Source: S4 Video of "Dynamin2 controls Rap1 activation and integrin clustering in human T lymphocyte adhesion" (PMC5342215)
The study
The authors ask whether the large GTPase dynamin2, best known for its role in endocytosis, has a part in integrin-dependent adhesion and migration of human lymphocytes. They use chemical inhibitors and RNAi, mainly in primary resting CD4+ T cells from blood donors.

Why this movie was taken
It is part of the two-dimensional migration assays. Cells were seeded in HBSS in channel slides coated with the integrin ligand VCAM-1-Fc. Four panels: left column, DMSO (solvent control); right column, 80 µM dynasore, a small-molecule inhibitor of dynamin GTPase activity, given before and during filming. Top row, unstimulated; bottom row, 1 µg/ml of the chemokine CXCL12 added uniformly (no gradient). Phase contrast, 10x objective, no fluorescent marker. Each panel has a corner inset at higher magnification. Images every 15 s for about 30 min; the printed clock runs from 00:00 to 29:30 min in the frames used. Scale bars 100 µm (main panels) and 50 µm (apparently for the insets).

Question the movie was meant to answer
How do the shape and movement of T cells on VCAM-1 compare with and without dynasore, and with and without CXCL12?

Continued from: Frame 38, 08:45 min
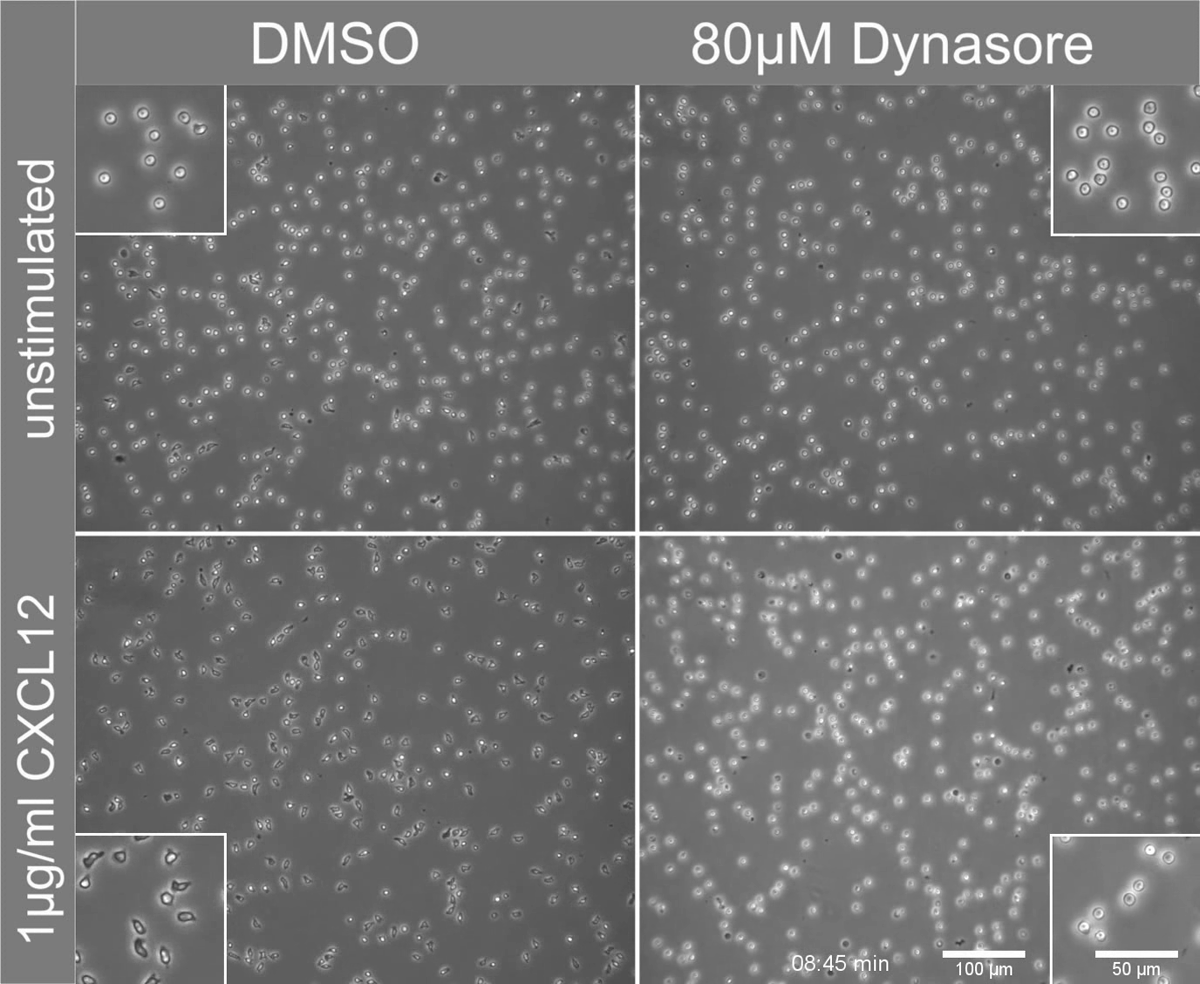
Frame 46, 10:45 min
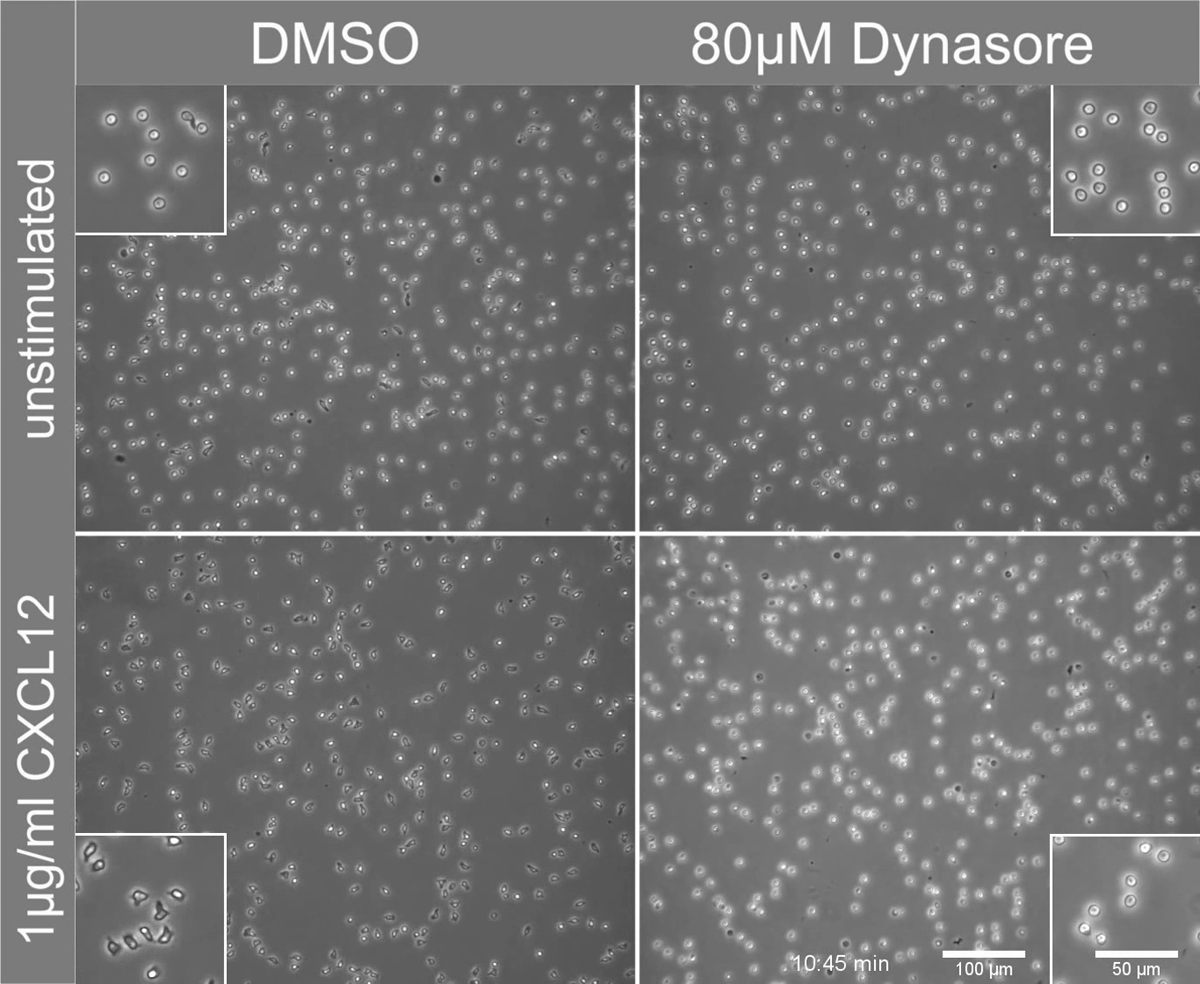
The CXCL12-treated control cells are colliding and regrouping again, showing that motility is sustained past ten minutes. In the enlarged group, scattered cells converge over about a minute into a loose cluster of roughly eight, some 45 µm across, which still holds at the end. Its members remain angular or tapered, so contact has not returned them to a resting, round state. Chance encounters, perhaps prolonged by brief cell–cell adhesion, explain this without a local attractant.

Without chemokine, the two members of the enlarged pair exchange states. The recent crawler finishes retracting and by about 09:00 is as round as a resting cell. Its partner, which had been round since 02:45, becomes irregular at 10:15–10:30 and by 10:45 has pushed out a dark process past the former crawler. Since both cells can be followed throughout, a round control cell is not necessarily one unable to respond: on VCAM-1 alone, the same cell can leave and re-enter the spread state, with at least seven minutes of rest in between.

Nearly all dynasore-treated cells stay round. With CXCL12, two neighbours pivot around each other without deforming, and without it one shifts about 6 µm; both fit passive movement of weakly held cells. The single lobed cell is unchanged.

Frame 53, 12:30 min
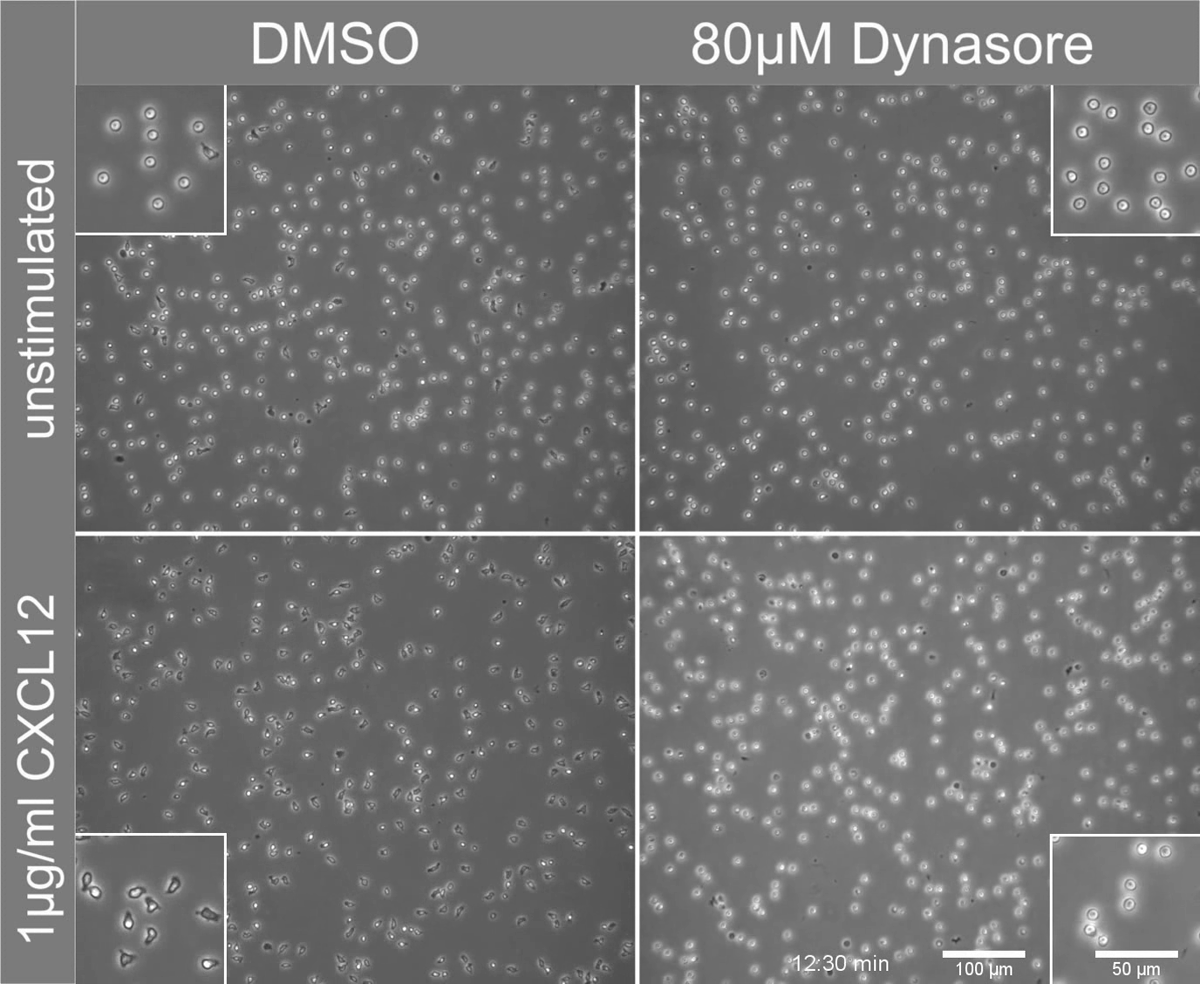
The CXCL12-treated control cells are dispersing again, so the loose cluster in the enlarged group was another transient encounter. Over 105 s its members separate into singles and small neighbouring pairs while staying polarised, several with a bright, rounded body and a dark, tapered end. The dense column of cells elsewhere also opens out. Separation without rounding suggests that cell–cell contacts give way while crawling machinery, probably actin turnover with cycling VLA-4 adhesions, stays active.

Without chemokine, the exchange of roles in the enlarged pair is completed. The cell that had just left its long round phase elongates, slides past its partner and leaves it, covering roughly 23 µm (about 13 µm/min), while the former crawler stays round and barely shifts. Two adjacent cells on the same ligand have thus swapped between rest and migration, which favours a reversible cell state, perhaps in integrin activation or cortical actin, over a fixed division into responders and non-responders.

Nearly all dynasore-treated cells stay round, shifting only a few micrometres with or without CXCL12, and the lobed unstimulated cell remains in place, so the block of crawling has held beyond twelve minutes.

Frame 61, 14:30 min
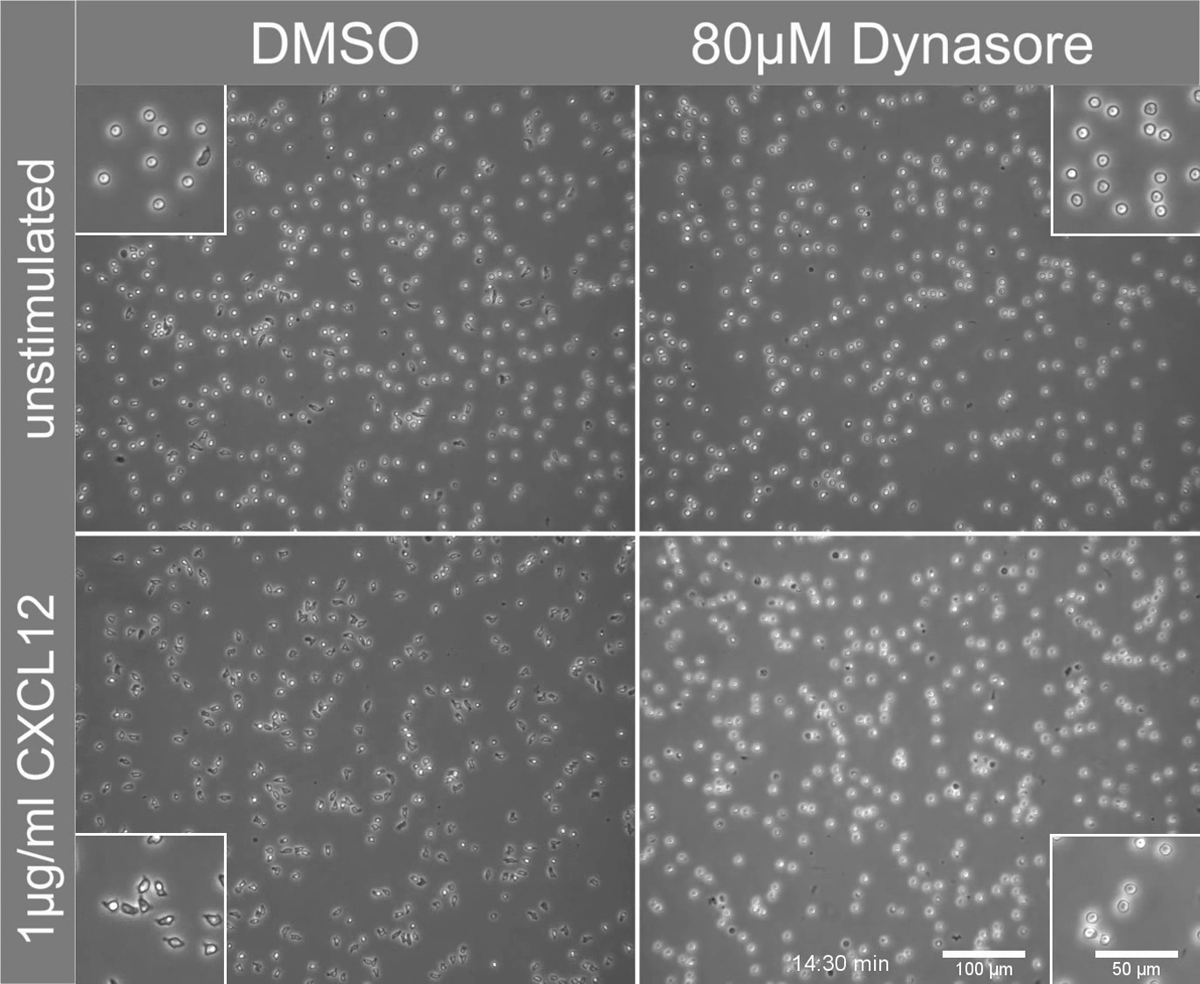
The CXCL12-treated control cells are in another round of encounter and regrouping, so chemokine-driven motility has not visibly adapted by 14 minutes. In the enlarged group, the scattered cells shift over two minutes: the lower side empties, four or five cells crowd together near the middle, and others line up beyond them. All remain dark-rimmed, angular or pointed, so polarity persists through contact. New small clusters appear elsewhere as earlier ones open, consistent with CXCR4 signalling sustaining protrusion and adhesion turnover without directing cells anywhere.

Without chemokine, the enlarged dark control cell appears to pause: it stays spread and elongated but turns its long axis, ending about 5 µm from where it was. It probably reoriented its front without net progress, so its earlier run was intermittent. A round neighbour slips about 7 µm without deforming.

Nearly all dynasore-treated cells remain round in both conditions. With CXCL12, a close pair tilts slightly, again compatible with passive movement. The dark lobe on the one unstimulated cell begins to shrink by 14:15 without the cell having travelled.

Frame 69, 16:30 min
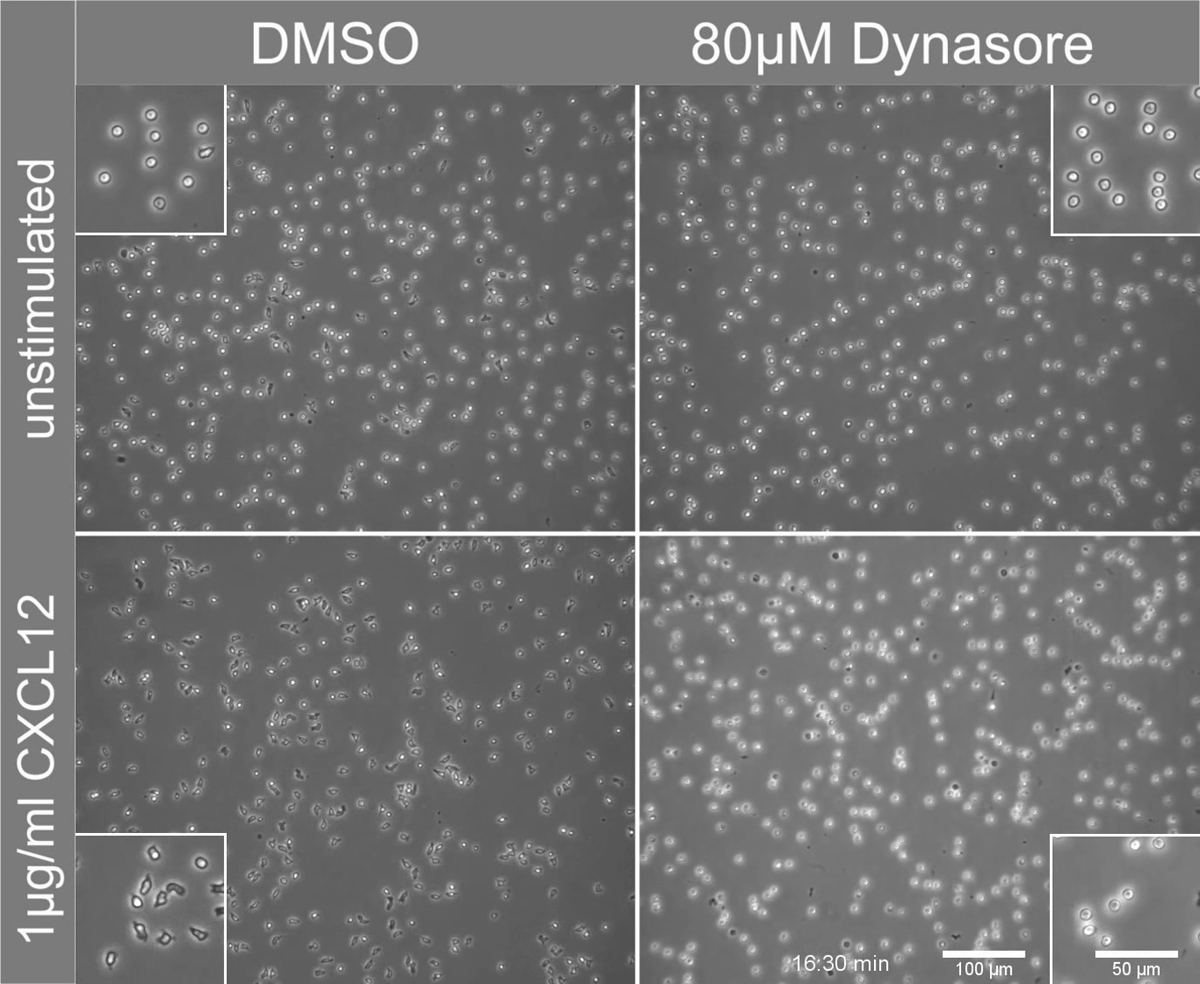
The CXCL12-treated control cells have completed another cycle of crowding and dispersal, this time within two minutes. In the enlarged group, they first pack more tightly near the middle, then open into a loose ring of mostly angular or tapered cells, one bent into a curve as if its front were turning. Two at the edge are bright and compact, probably in a contracted phase rather than back at rest. Elsewhere, cells form new strings and clumps as others dissolve, so chemokine still sustains actin and adhesion turnover without a common direction.

Without chemokine, the enlarged dark control cell stops elongating and draws into a smaller, partly bright profile, shifting only about 2–3 µm. It has probably withdrawn much of its spread area, extending its pause.

Nearly all dynasore-treated cells stay round. With CXCL12, the close pair tilts further, and without it one cell slips about 5 µm; neither deforms, so passive movement remains likelier than crawling. The dark lobe on one unstimulated drugged cell is almost gone by about 15:45 and the cell is round again. Loss of the lobe back into a rounded cell fits a bleb or blunt protrusion being retracted better than debris, so membrane can still be pushed out without becoming a crawling front.

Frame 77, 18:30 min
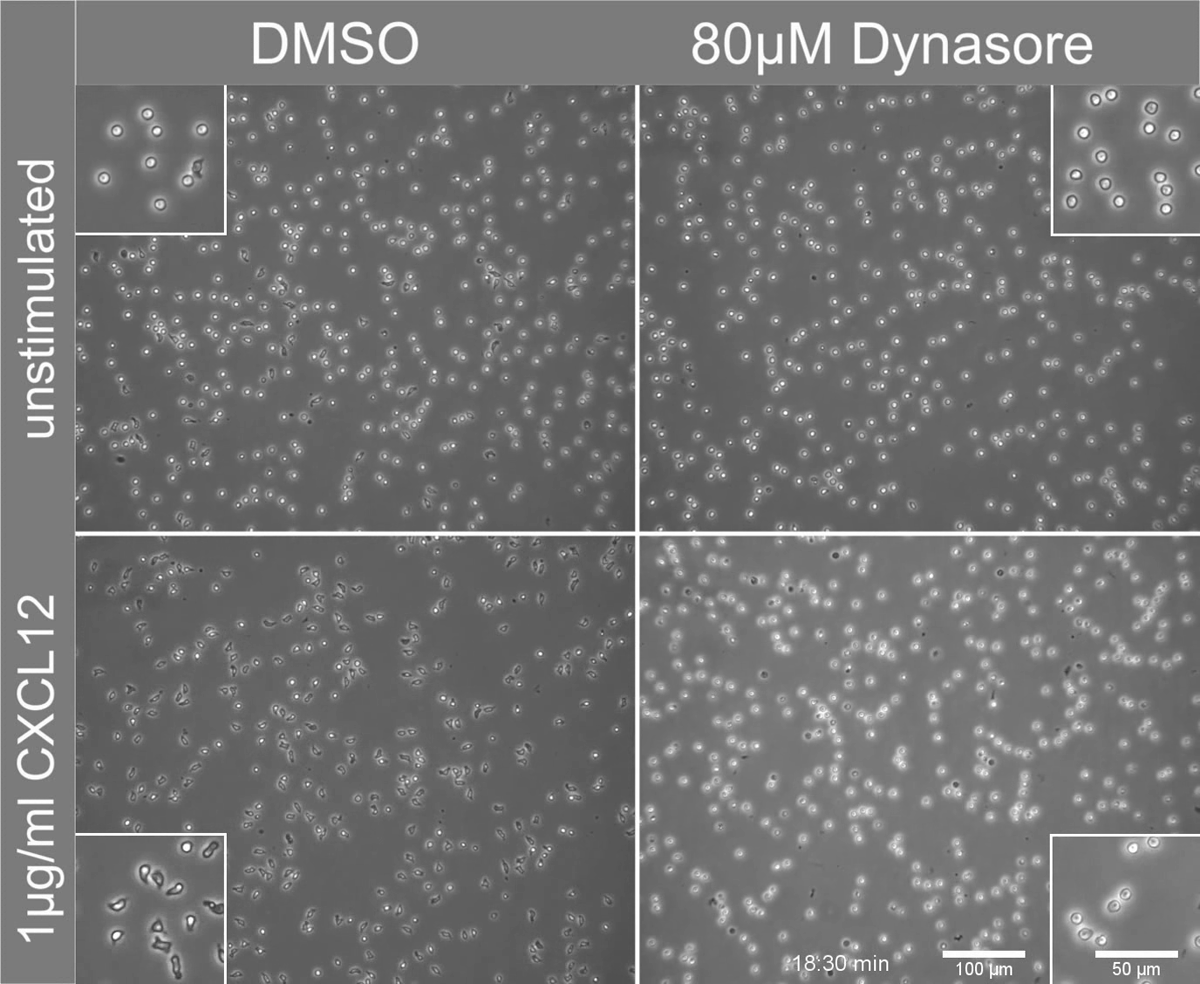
The paused migrant in the chemokine-free control has restarted, so its earlier stop was temporary. The enlarged dark cell stays small for more than a minute, then elongates and moves roughly 10 µm toward a round neighbour, which barely shifts. The delay followed by quick re-extension suggests that its actin machinery probably had to rebuild a front before new VLA-4 contacts could support crawling; at any one time VCAM-1 alone supports such stop-and-go motility only in a minority.

The CXCL12-treated control cells break up the loose ring in the enlarged group, forming a short oblique row and a separate lower group. Several carry a bright body with a dark, tapered end, so polarity survives the rearrangement, still with no common direction.

Nearly all dynasore-treated cells stay round. With CXCL12, one slides about 7 µm beside its neighbours while an adjacent pair hardly moves; without it, others slip up to about 5 µm. Such uneven shifts argue against bulk drift alone, but the lack of deformation still favours passive movement of weakly held cells. A few unstimulated drugged cells carry a small dark lobe without going anywhere.

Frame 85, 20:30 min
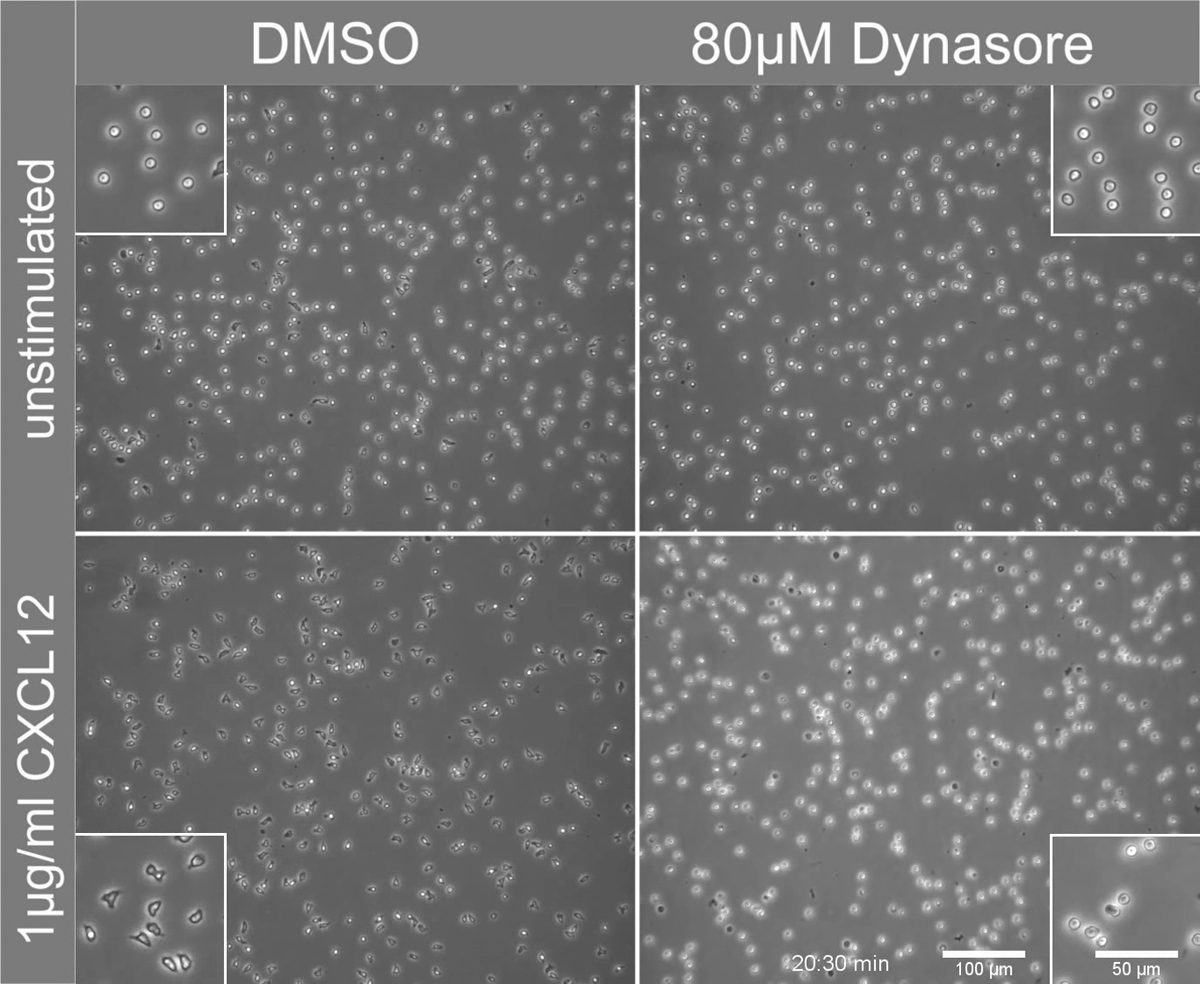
The CXCL12-treated control cells keep trading neighbours after twenty minutes, so chemokine still sustains their crawling. In the enlarged group, the oblique row disperses within two minutes, leaving a triangular cell, a bent one and two elongated cells side by side. Early on, one cell there looks briefly bright and round, but angular cells occupy that area by 30 s later. Rounding can therefore be a short contractile phase between bouts of protrusion, although identity is uncertain. A denser crowd gathers elsewhere, again without a shared direction.

Without chemokine, the restarted migrant first lingers beside its round neighbour, then glides away to the edge of the enlarged area, moving over 10 µm mostly in the second minute. The neighbour stays put, so contact neither held the migrant nor activated its partner.

Most dynasore-treated cells keep their round outlines, shifting up to about 4 µm. With CXCL12, however, one cell of a close pair changes shape: from about 19:00 it darkens and bulges on one side, and by 19:45 a blunt, dark lobe extends beyond its outline while its bright body stays beside its partner. The gradual growth from the cell itself suggests a large bleb or blunt protrusion, although attached debris cannot be fully excluded. The cell does not elongate or travel, so the drug appears to block productive polarity more than every shape change.

